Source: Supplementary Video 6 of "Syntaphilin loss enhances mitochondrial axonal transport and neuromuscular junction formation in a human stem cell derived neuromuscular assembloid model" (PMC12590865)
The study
The authors build a human 3D model of the neuromuscular junction by fusing spinal cord organoids, made from human embryonic stem cells, with spheroids of human primary skeletal muscle cells. They use it to test whether removing syntaphilin, a protein that anchors mitochondria in axons, affects nerve-muscle contacts.

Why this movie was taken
It belongs to the functional description of the model. It shows a skeletal muscle spheroid grown alone, with no spinal cord organoid and so no motor neurons, at the stage the authors call D30. The muscle cells are primary human myoblasts embedded in Geltrex gel and switched to differentiation medium; syntaphilin was not edited in them. No drug or stimulation is mentioned. The image is a single greyscale transmitted-light view, with no fluorescent marker described and no labels, clock or scale bar in the frames seen. The file has 100 frames; frame interval, duration and scale are not stated. The exact day count behind 'D30' is not spelled out for this movie.

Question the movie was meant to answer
What spontaneous movement, if any, is seen in muscle spheroids cultured without motor neurons?

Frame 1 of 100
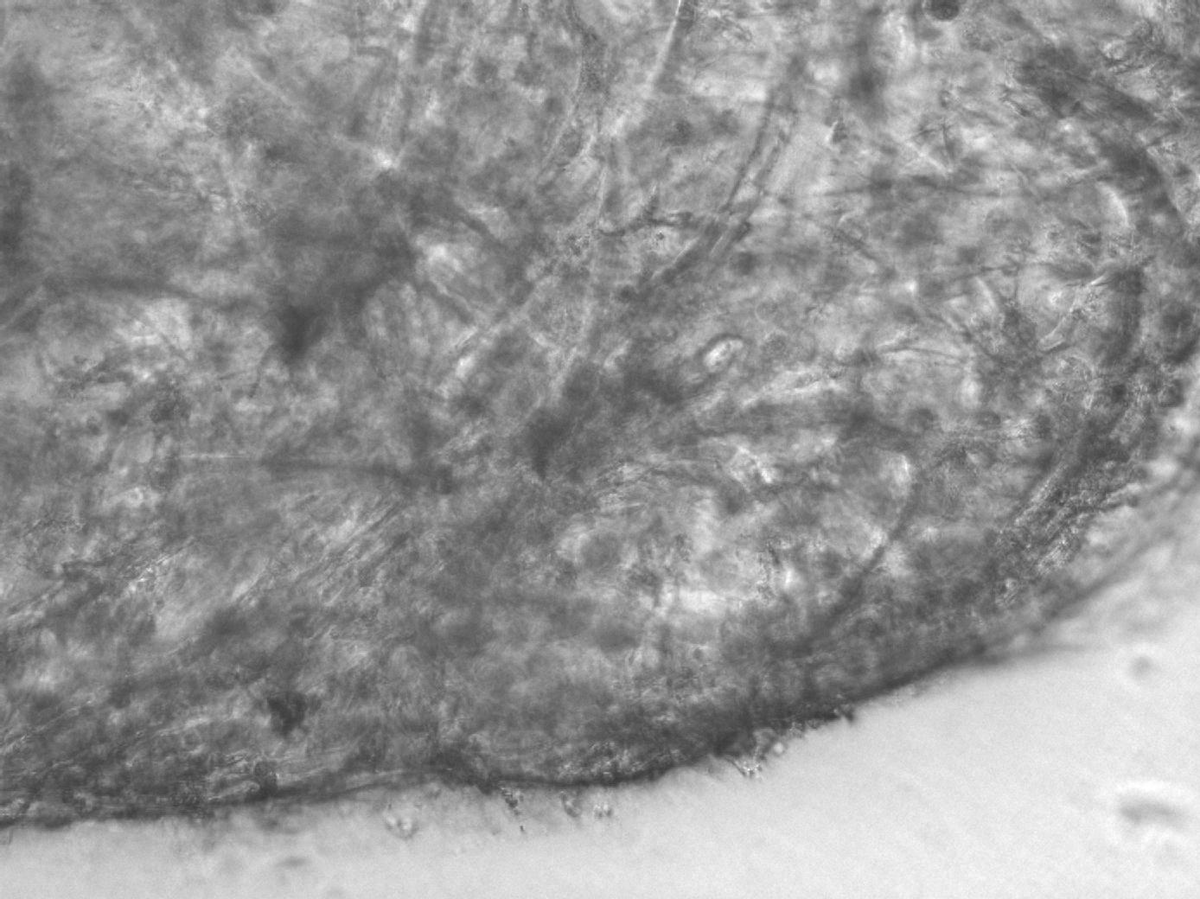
Human myoblasts in this spheroid have been pushed out of the cell cycle by differentiation medium, which in such cultures drives them to fuse into multinucleated myotubes, while the Geltrex supplies a laminin-rich matrix for anchorage. The tissue here fits that state: long, roughly parallel strands, probably myotubes or bundles of them, cross the interior in several directions and curve along the margin, where a dense, compact rim suggests that cells and matrix have aligned under tension. A few rounded bodies and granular clumps cling to the outer surface, probably dead or shed cells, and the darkest patches inside are thicker or denser cell masses, which transmitted light cannot identify.

In the body, motor axons release acetylcholine, the fibre depolarises, the sarcoplasmic reticulum releases calcium, and sarcomeres shorten. No motor neuron is present here, so any twitch would have to start within the muscle. Culture systems differ in this: rat myotubes grown without neurons fire and contract on their own (PMC5095645), whereas human primary myotubes typically do not contract until they are innervated (PMC7909653). The movie therefore sets the nerve-free baseline against which innervated spheroids can be judged.

A single frame cannot show whether these cells are contracting or have mature sarcomeres; strands shortening and tugging their neighbours would be the evidence.

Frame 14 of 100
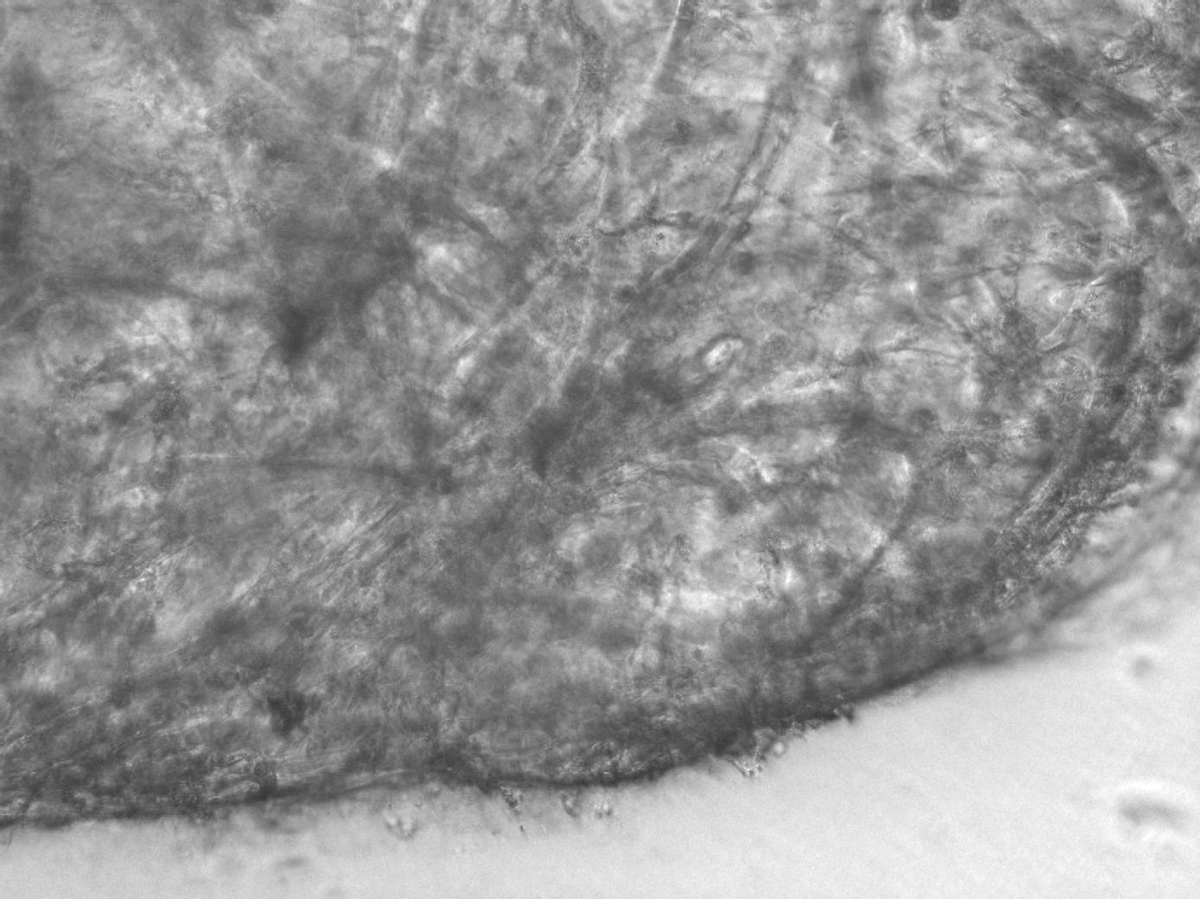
A small patch of the muscle twitches once, at frame 7, while the rest of the spheroid stays mechanically quiet. Beside a dark cell mass in the interior, between the long paired strands and the curved margin, tissue is displaced by up to about a thousandth of the field's width, and tissue on either side of the spot is pulled in different directions, partly toward it. Roughly half of the shift remains at frame 8 and by frame 9 the patch is back in place. This jerk and recoil most simply fits one or a few myotubes firing spontaneously, since there is no nerve to release acetylcholine; motion of another cell type or of trapped material cannot be excluded without a calcium or voltage signal.

The pull fades within a short distance and no neighbouring strand joins in, so the event is not coordinated contraction. It is too slight to notice at normal viewing.

The spheroid also draws in very slowly: its lower margin and attached debris creep inward far less than the twitch moved its patch, while specks in the medium stay put. Slow actomyosin tension or settling of the tissue could produce this.

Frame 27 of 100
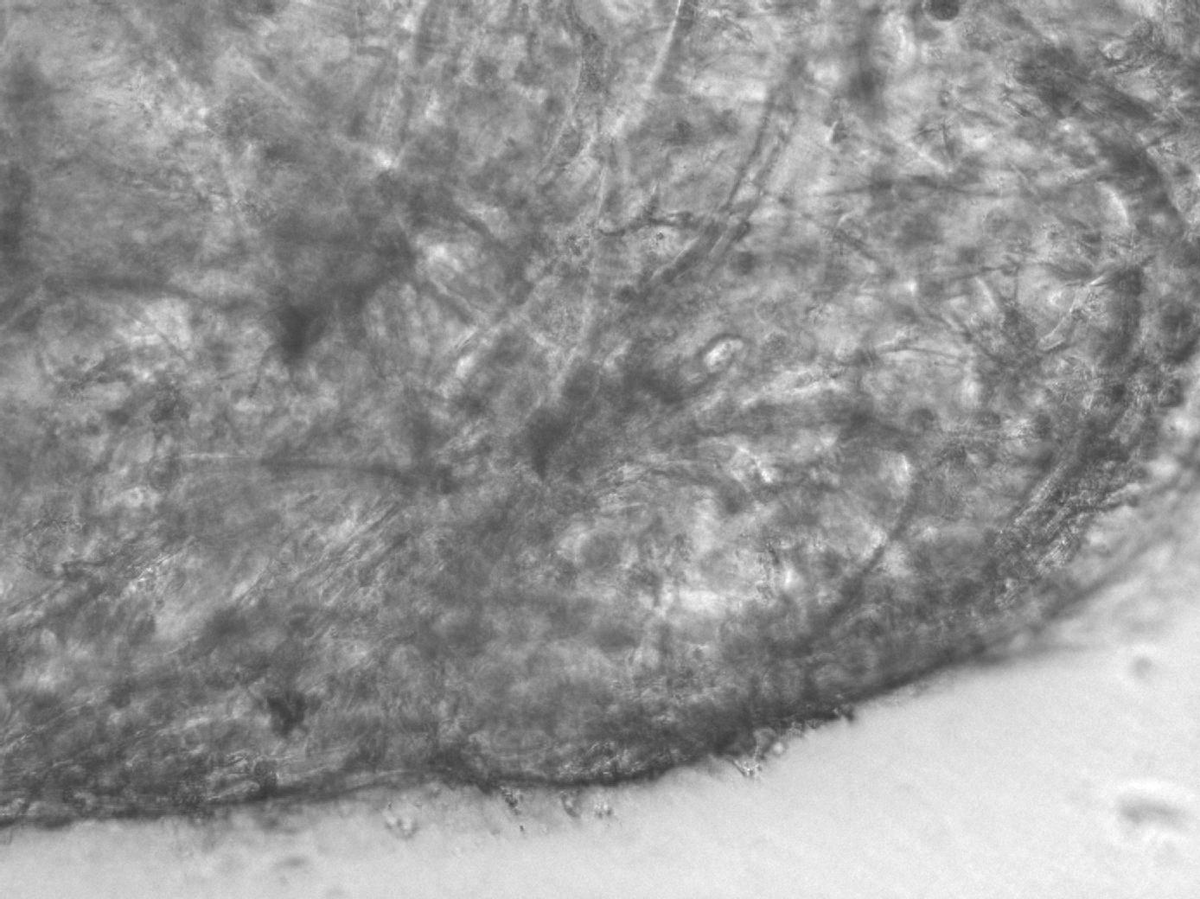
The same interior patch jerks again at frame 19, more weakly than at frame 7, and recovers almost completely by the next frame. The repeat at one site, with a similar pattern of pull, makes a spontaneously excitable myotube or small group of myotubes more likely than a particle drifting by. In the absence of neurons, unstable membrane potential or spontaneous calcium release could trigger it; neither is reported in this view. All other strands stay at rest, so the discharge, if that is what it is, neither spreads nor recruits neighbours.

The tissue's edge continues its slow, one-way drawing-in, and interior tissue moves less than the margin, so the spheroid is compacting slightly rather than simply drifting across the field. Tension from actomyosin in the muscle cells, and in any fibroblast-like cells present, could do this; gradual settling or tilting of the spheroid is an alternative.

The baseline is therefore nearly quiet: strong, frequent twitching is absent, but at least part of the muscle probably can shorten without a nerve.

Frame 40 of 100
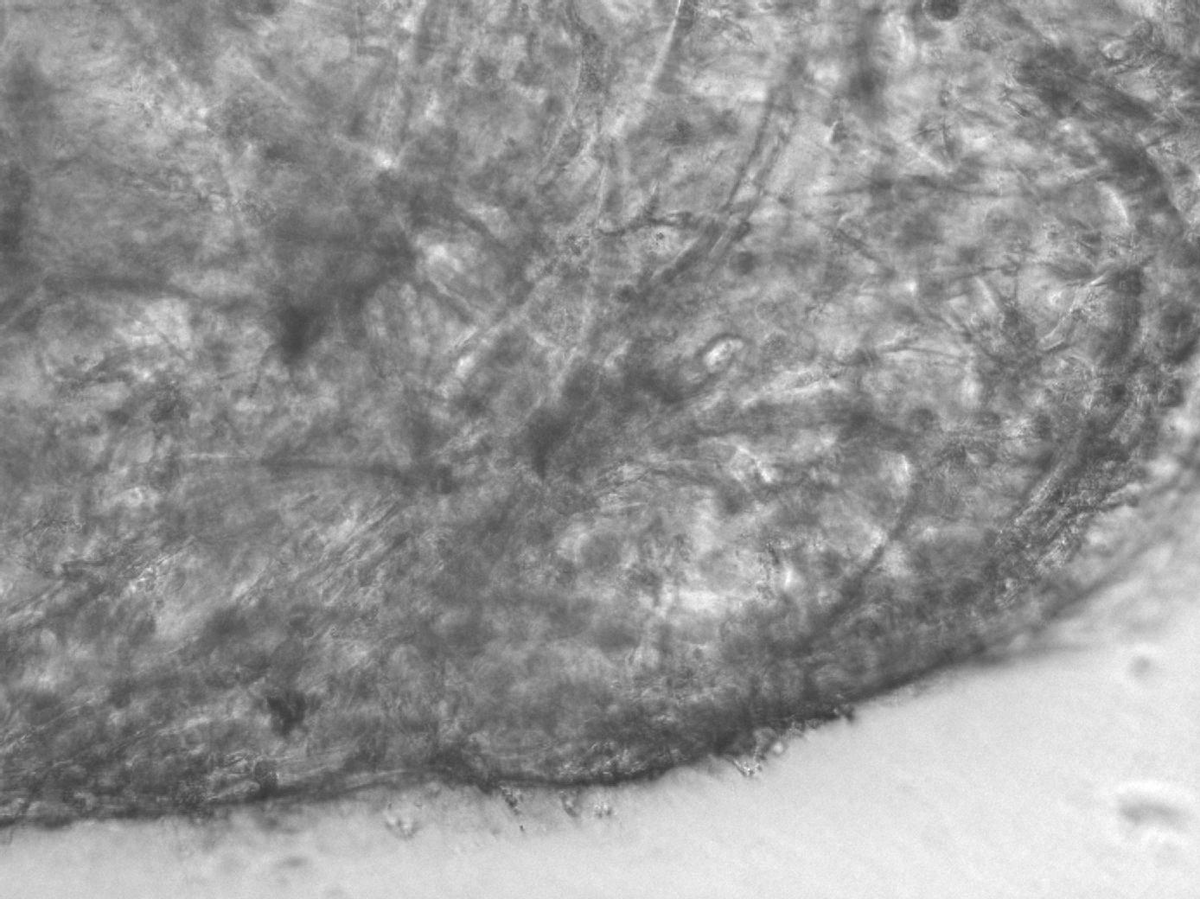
The muscle shows no further twitch over this interval; the interior patch that jerked earlier is still, and no other strand shortens and recovers. Only the slow inward creep of the margin goes on, carrying the marginal bundles with it by an amount too small to see directly.

Lack of a nerve does not by itself guarantee silence. Adult fibres that lose their motor axons often begin to fibrillate, as spontaneous opening of their sodium channels triggers action potentials (PMC4273590). The earlier local jerks resemble that kind of isolated firing in scale, but these myotubes have never had a nerve in this culture and most of them stay still. One possible reason is a poor resting potential: in that study, human myotubes grown from ALS patients rested at only -40 to -25 mV and had to be hyperpolarised before they could fire, which would fit inactivated sodium channels. Too little sarcomere organisation would also keep a discharge invisible. These explanations are guesses, and stillness cannot rank them. Fibrillation of single fibres deeper in this dense tissue could be too small to detect.

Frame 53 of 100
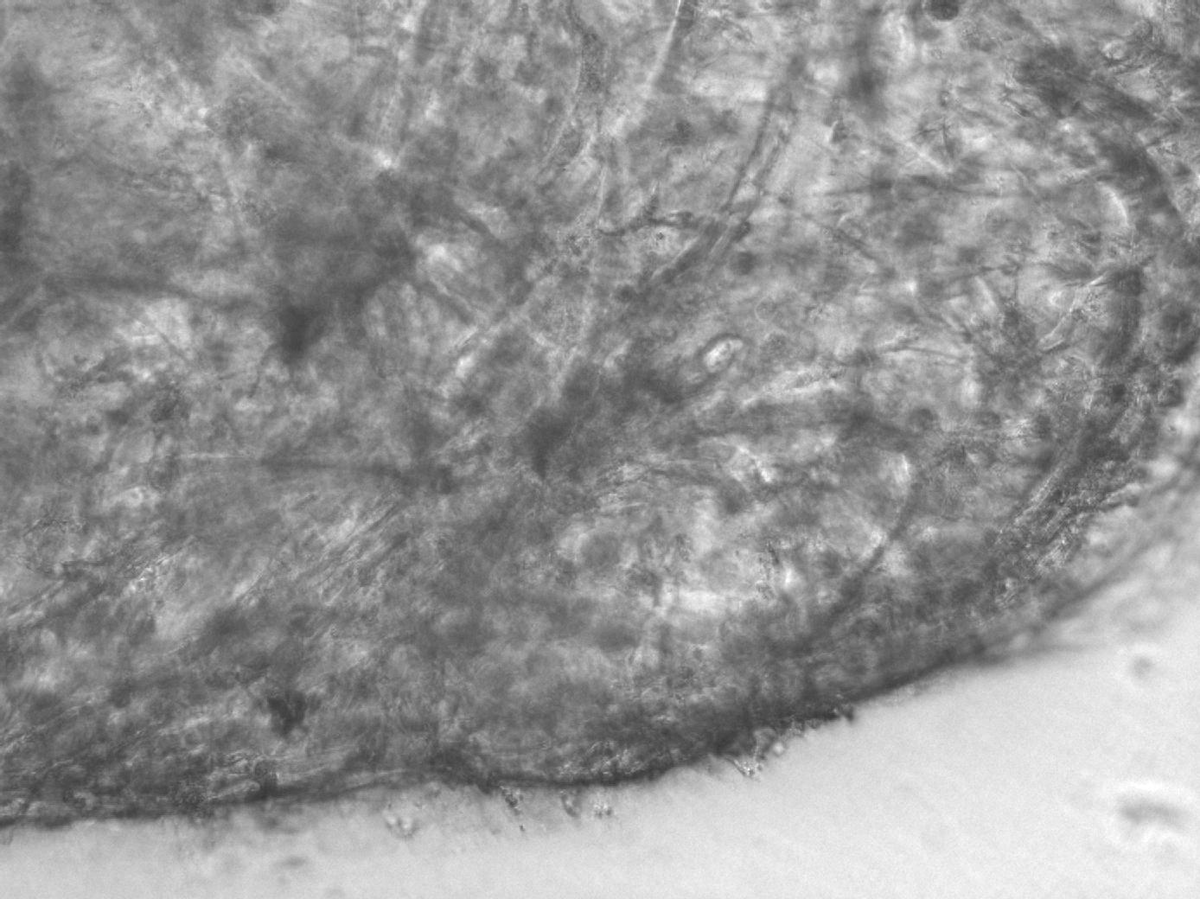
The muscle makes no twitch as the recording passes its midpoint, and the patch that jerked twice early on remains silent. The margin and the debris stuck to it keep drawing inward together, very slowly and without any jerk, so the debris is being carried by the rim rather than moving by itself.

In other nerve-free cultures, myotubes still make acetylcholine receptors and even cluster them, especially on laminin (PMC7066178), so missing receptors need not explain the rarity of contraction. Without nerve terminals there is simply no pulsed transmitter release to open them together, and any self-generated depolarisations here are probably too rare, too weak or too poorly coupled to shortening to move the tissue often. Receptor expression itself is invisible in this unlabelled view. The longer quiet stretch shows that the early jerks were not the start of a regular rhythm, but leaves the excitability of the other myotubes untested.

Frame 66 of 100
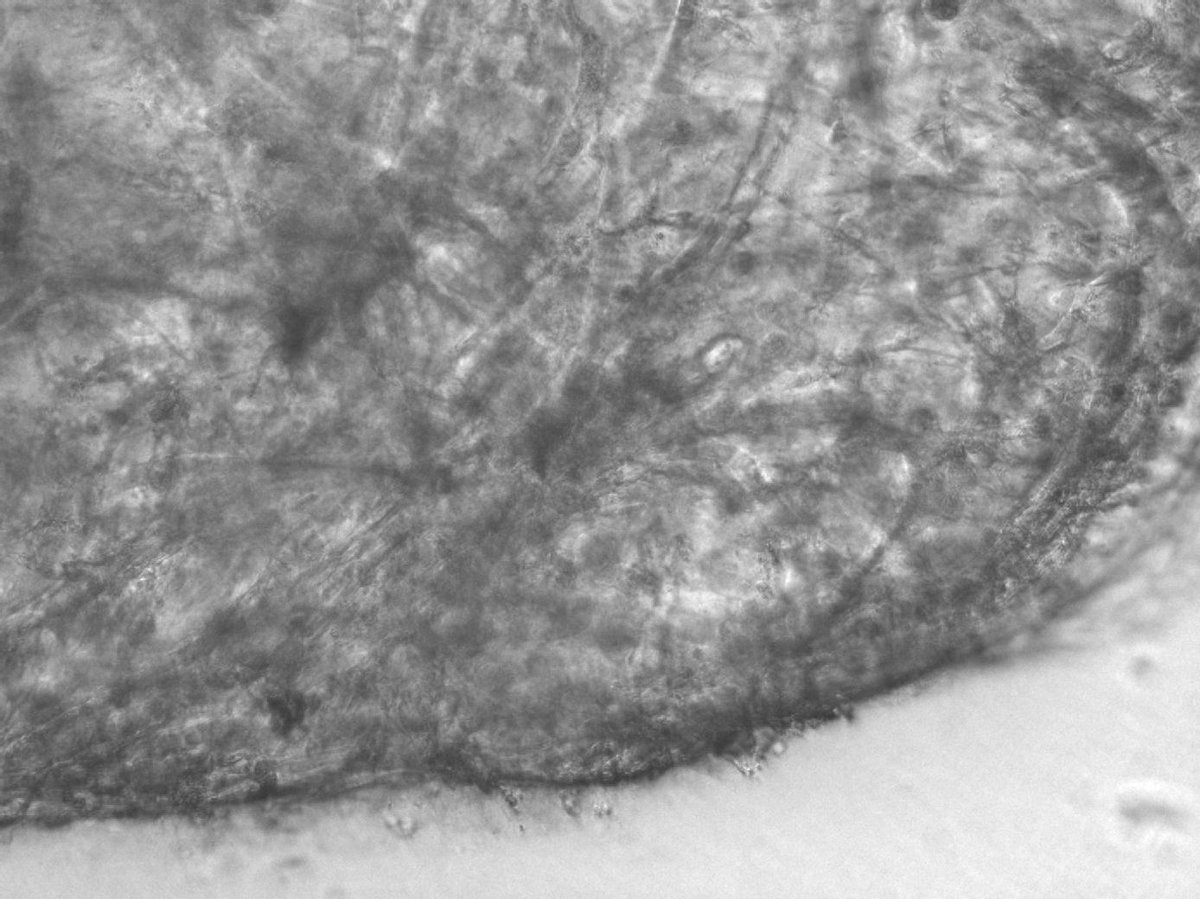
The muscle again makes no twitch, and two-thirds of the recording has now passed with only the two slight, local jerks near its start. The strands keep their arrangement, while the rim continues its slow drawing-in without any relaxation outward.

Near-stillness could in principle mean a sustained contracture, with calcium held high and cross-bridges continually engaged, and slow creep could be one sign of it. That is less likely: in skeletal muscle, prolonged activation usually fades or damages the fibre, and no slackening, tearing or new rounding of cells appears here. A slow, smooth compaction fits better with steady tension from the cytoskeleton of muscle or fibroblast-like cells acting on a soft matrix, or with passive settling. Myotubes at rest, with calcium pumped back into the sarcoplasmic reticulum and myosin kept off actin by troponin and tropomyosin, remain the simpler reading for most of this tissue. A calcium reporter would distinguish these states; this unlabelled view cannot.

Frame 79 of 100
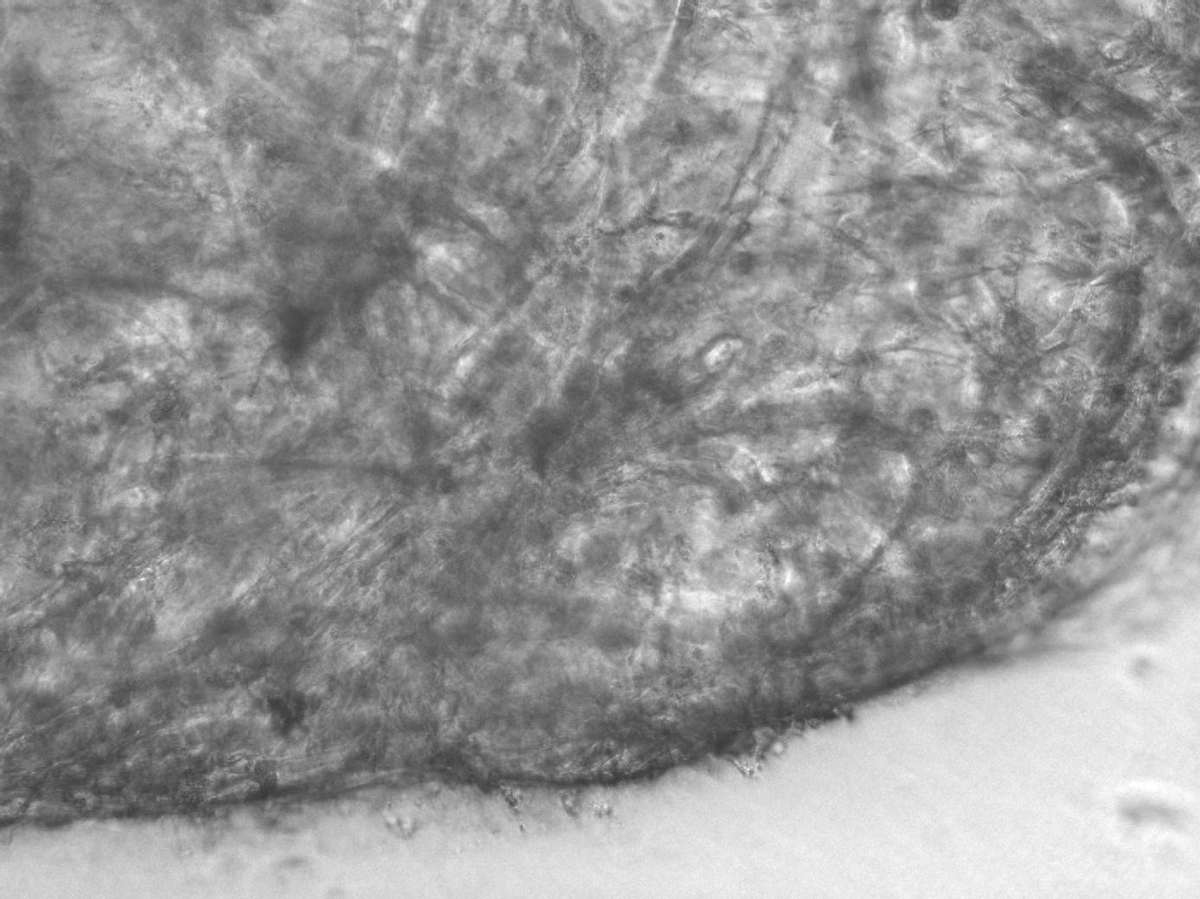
The muscle still makes no new twitch, and its slow inward creep continues at the margin, a little slower than at the start.

The way skeletal muscle is wired helps explain why movement here has been rare and local. Mature fibres, unlike heart cells, are not electrically joined by gap junctions, and motor axons supply synchrony by branching onto many fibres at once. Muscle that has not been innervated is different: connexins are expressed during myogenesis and disappear around the time innervation matures (PMC4261799), and rat myotubes cultured without neurons show signs of electrical coupling, although the current spreading from one is often too weak to fire the next (PMC5095645). Some coupling may therefore remain here. It would have to be weak, because the early jerks stayed within one small patch and recruited no neighbouring strand.

These jerks suggest that some cells are alive and contractile, but they say little about the rest; a viability test or direct stimulation would be needed to show that the still tissue is a resting, competent muscle.

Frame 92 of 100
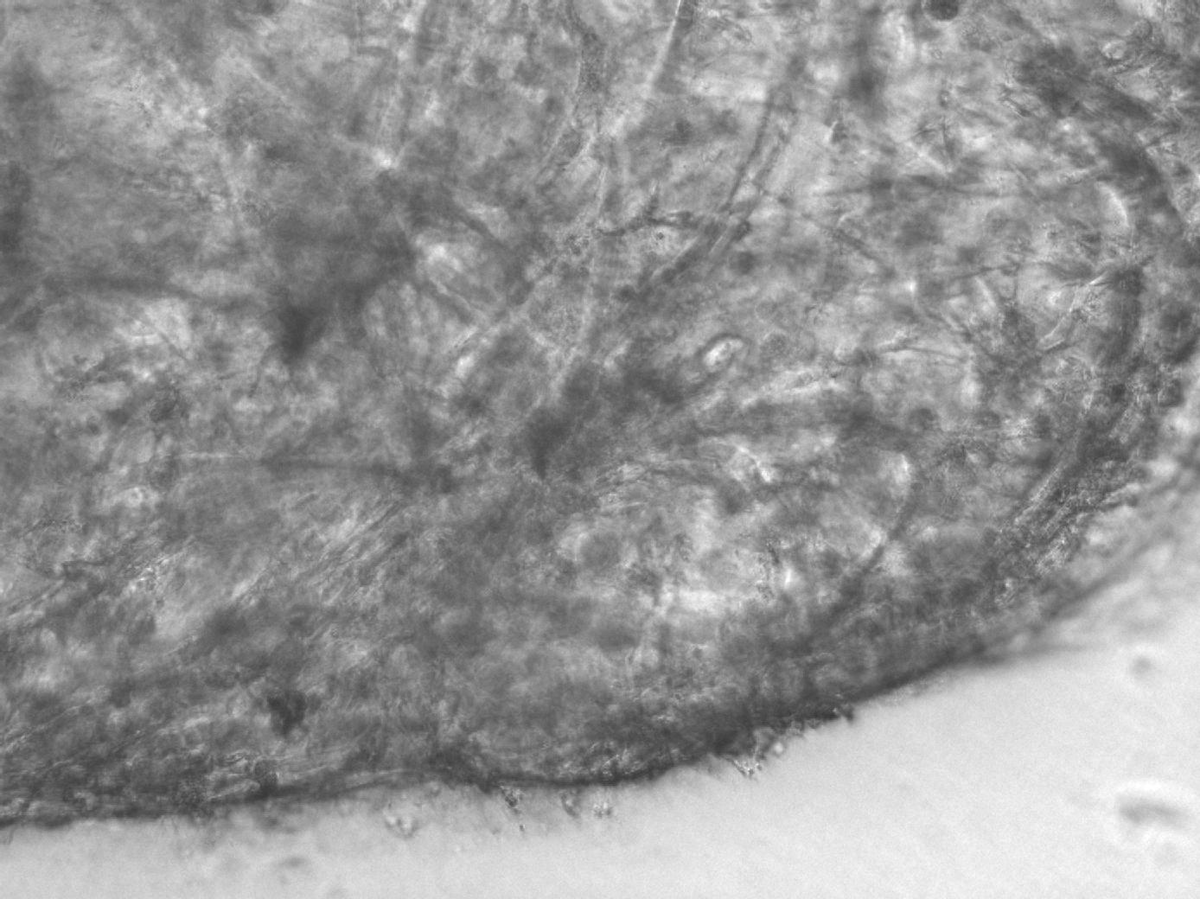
The muscle remains free of twitches close to the end of the recording, and the margin goes on creeping inward almost imperceptibly. For this part of one spheroid, the nerve-free state is near-silence: two slight, local jerks early on, then a long stretch without any.

This baseline matters for reading innervated tissue, because a nerve can do two things for muscle. It triggers contraction within milliseconds through acetylcholine. In other systems it also matures the fibre over days, with agrin clustering receptors and repeated activity promoting sarcomere and calcium-handling development. Human primary myotubes cultured with rat spinal cord began to contract after 7 to 10 days of co-culture (PMC7909653). Movement in a fused spheroid could therefore reflect nerve drive or better-matured muscle twitching on its own. Rapid loss of movement after blocking acetylcholine receptors would point to nerve drive, whereas the jerks seen here, with no nerve present, would not be expected to need those receptors. The movie alone cannot say which contribution is missing.

